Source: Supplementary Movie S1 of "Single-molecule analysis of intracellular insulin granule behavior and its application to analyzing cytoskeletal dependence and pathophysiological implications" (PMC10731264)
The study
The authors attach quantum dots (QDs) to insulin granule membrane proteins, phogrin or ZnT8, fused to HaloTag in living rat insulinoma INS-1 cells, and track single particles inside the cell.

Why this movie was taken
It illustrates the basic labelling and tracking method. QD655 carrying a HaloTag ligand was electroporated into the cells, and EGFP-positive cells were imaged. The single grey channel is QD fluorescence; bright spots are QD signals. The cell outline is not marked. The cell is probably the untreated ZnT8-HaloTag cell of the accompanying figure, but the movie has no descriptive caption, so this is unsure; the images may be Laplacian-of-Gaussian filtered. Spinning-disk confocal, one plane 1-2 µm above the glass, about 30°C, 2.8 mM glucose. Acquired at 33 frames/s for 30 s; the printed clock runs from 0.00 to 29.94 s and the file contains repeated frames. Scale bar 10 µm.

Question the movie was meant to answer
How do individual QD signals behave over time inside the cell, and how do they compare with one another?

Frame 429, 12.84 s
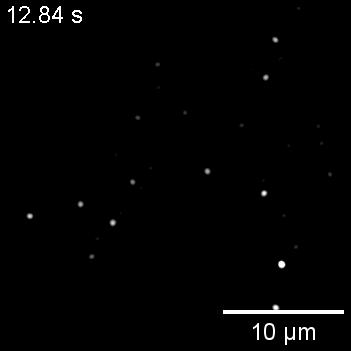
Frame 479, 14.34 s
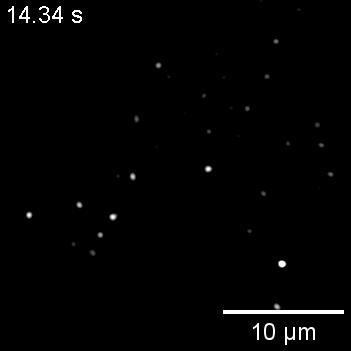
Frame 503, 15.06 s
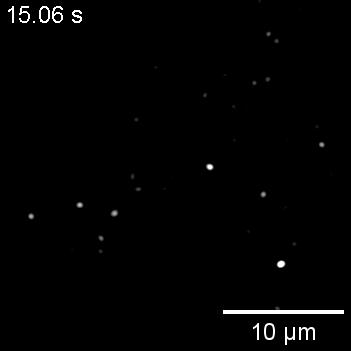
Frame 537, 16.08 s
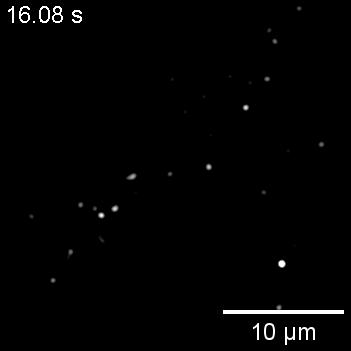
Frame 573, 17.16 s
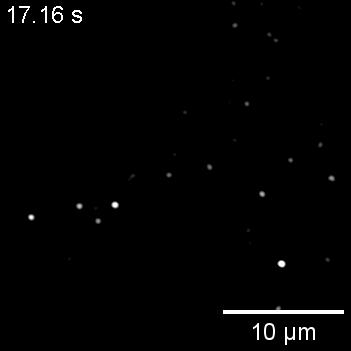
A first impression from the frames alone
A slow directed mode: two granules creep 1.7-2.5 µm at about 0.25-0.35 µm/s for 5-10 s. Seen: joined across notes, the bright left-hand granule moves about 1.7 µm toward the top of the field between 12.84 and 17.94 s, with little sideways motion. The topmost one moves about 2.5 µm inward over about 10 s on a gently curved path. The notes reported these as separate short creeps, and the summary lists only runs at 0.7-2 µm/s. Neighbours, including the held left particle, do not follow, so drift is unlikely. Inference: this may be a second transport class and not caged rattling. Candidates are myosin Va on actin, motors under heavy load, a granule riding on a sliding microtubule, or one hitchhiking on another organelle. Identity is uncertain for the topmost one near 24.4 s, when a second emitter lights beside it and the track shifts sideways by about 0.4 µm.

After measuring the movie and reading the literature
Slow, steady creeping of two insulin granules
In one cell, two of two named insulin granules creep about 1.6 and 2.9 micrometres along nearly straight paths at about 0.3 micrometres per second, but this looks like the slow end of ordinary directed transport, and a separate class of movement was not shown.

The decisive tests of the proposed second transport class, drugs, labelled cytoskeleton and more cells, could not be run: there is one movie, one cell, one channel. The one class test that could be run, the speed distribution, did not support it.

What is seen is real. Most granules here sit and rattle, and a few dash; both named granules (2 of 2) creep. The bright left-hand one covers 1.64 µm between 12.8 and 17.9 s at a fitted 0.36 µm/s, with 0.056 µm of sideways spread and no backward half-second. The topmost one enters near 17.2 s and covers 2.94 µm from 17.5 to 28 s at 0.27 µm/s. A second emitter overlaps it at 24.2-24.6 s, so identity there is uncertain, but each part is slow and forward.

It is not drift: six other spots moved 0.03-0.43 µm during the left leg. It is not plain wandering: random walks matched to short-time motion, or to the median particle, gave no such leg in 3000 simulations. Walks with the particles' own persistence did so in 2% and 14%. Against a strict directed label, the uncorrected exponents during the legs (1.47; 1.16-1.29) fall below the paper's 1.5 cut.

The left granule makes five slow legs (0.26-0.38 µm/s, ends picked by eye), turning sharply, with long holds. Its main leg is as narrow along the path as across it, which argues against a blur of ordinary fast runs and pauses, though not against rare 1-s runs. The top granule does not pass that test, so smooth slowness is supported in 1 of 2.

Segments range from about 0.2 to 2 µm/s. One broad distribution fits better than two by BIC, but the bootstrap is borderline (p=0.053), and slow segments fill about 62% of moving time above 0.15 µm/s. Co-motion reached p<0.05 in 3 of 36 partners of the left granule, all distant, and in 0 of 15 for the top.

The paper draws these trajectories without time in Fig. 1G and says its analysis cannot separate modes within a track. The nearest paper opened reports directed INS-1 runs of about 1.2 µm/s, slowed to about 0.7 by drugs; another treats anything above 0.2 µm/s as directed. The creep therefore falls within recognised directed motion. The key myosin Va paper was unreadable. Slow motor transport is the likeliest cause, by inference only.

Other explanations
1. Myosin Va (or another myosin) walking on actin: about 15%. For: slow, smooth, plausible speed (inference). Against: the paper finds F-actin loss increases D and alpha. Untested: no actin label.

2. Granule carried by another structure (organelle, growing microtubule end, sliding microtubule): about 15%. For: smoothness in 1 of 2 granules; EB3 tips in INS-1 cells at low glucose move at 256 nm/s, close to the creep speed; 3 of 36 partner tracks of the left granule show positive velocity correlation at p<0.05 (about 2 expected by chance, uncorrected, 7-11 µm away). Against: 0 of 6 partners within 4 µm and 0 of 15 for the top granule reach that (broad nulls, so low power); the left granule reverses at similar speed; sliding marks in beta cells count as motile from 0.06 µm/s and sliding is promoted by glucose, while this cell is at 2.8 mM. 

3. Confined or correlated random walk: about 5%. Against: 0 of 3000 for Brownian and population-median fBm. For: fBm with the particles' own alpha gives it in 2% and 14% of runs, but that is itself persistent motion.

4. Stage or cell drift, bulk flow: about 2%. Six other spots do not follow, and one particle near x 97 px moves the opposite way at 14-18 s.

5. A chain of blinking emitters: about 3%. Left: full coverage, largest frame step 0.15 µm at 13-17 s. Top: a swap at 24.4 s remains possible.

6. Fast runs with unresolved pauses: disfavoured for the left granule except at about 1-s runs; open for the top one.

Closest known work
NEAREST: PMC4195697 (opened in passages): INS-1 granules by TIRF; stationary, diffusive-like and directed; directed velocity 1.19 µm/s in low glucose, 0.68 on taxol, 0.71 with cytochalasin D. Same: directed runs in INS-1 at low glucose. Differs: faster mean, beneath the membrane, no slow class in the passages read. Left as new: only that two granules, 1-2 µm above the glass, hold about 0.3 µm/s for several seconds, one of them smoothly and with reversals.

PMC12457985 (opened in passages): INS-1E tracking; drifted motion is anything above 0.2 µm/s, tracks split by mode. A 0.3 µm/s creep would count as ordinary directed motion.

PMC4058080 (opened in passages): MIN6 GFP-phogrin vesicles; vigorous movement is over 10 µm/min (0.17 µm/s), so the creep is above that limit.

PMC9305484 (opened in passages): review; bidirectional motor transport on a meshed microtubule network with track switching; no such speeds in the passages read.

PMC12582565 (opened in passages): microtubule sliding in MIN6; marks, not granules; promoted by glucose.

PMC9478610 (opened in passages): review; nothing on this speed in the passages read.

PMC1142415 (myosin Va in MIN6; not in the open collection) could not be read and may hold the closest slow-motion data.

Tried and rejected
Drift, repeated frames and blink chains. Co-motion of neighbours: a dim neighbour near x 97 px looked co-moving in stills, but goes the other way at 14-18 s; velocity correlations were p<0.05 in 3 of 36 partners (left) and 0 of 15 (top). Separate slow peak in speed: not resolved, borderline. Stop-and-go of fast runs: disfavoured for the left granule, open for the top; that simulation assumes along-path noise equals across-path noise. A first straightness measure gave values over 1 and was replaced. The 0.5 µm length cut and track splitting bias the segment list, and segments from one particle are not independent. NOT RUN because impossible here: raw 33 frames/s data, drugs, labelled microtubules or actin, other cells.

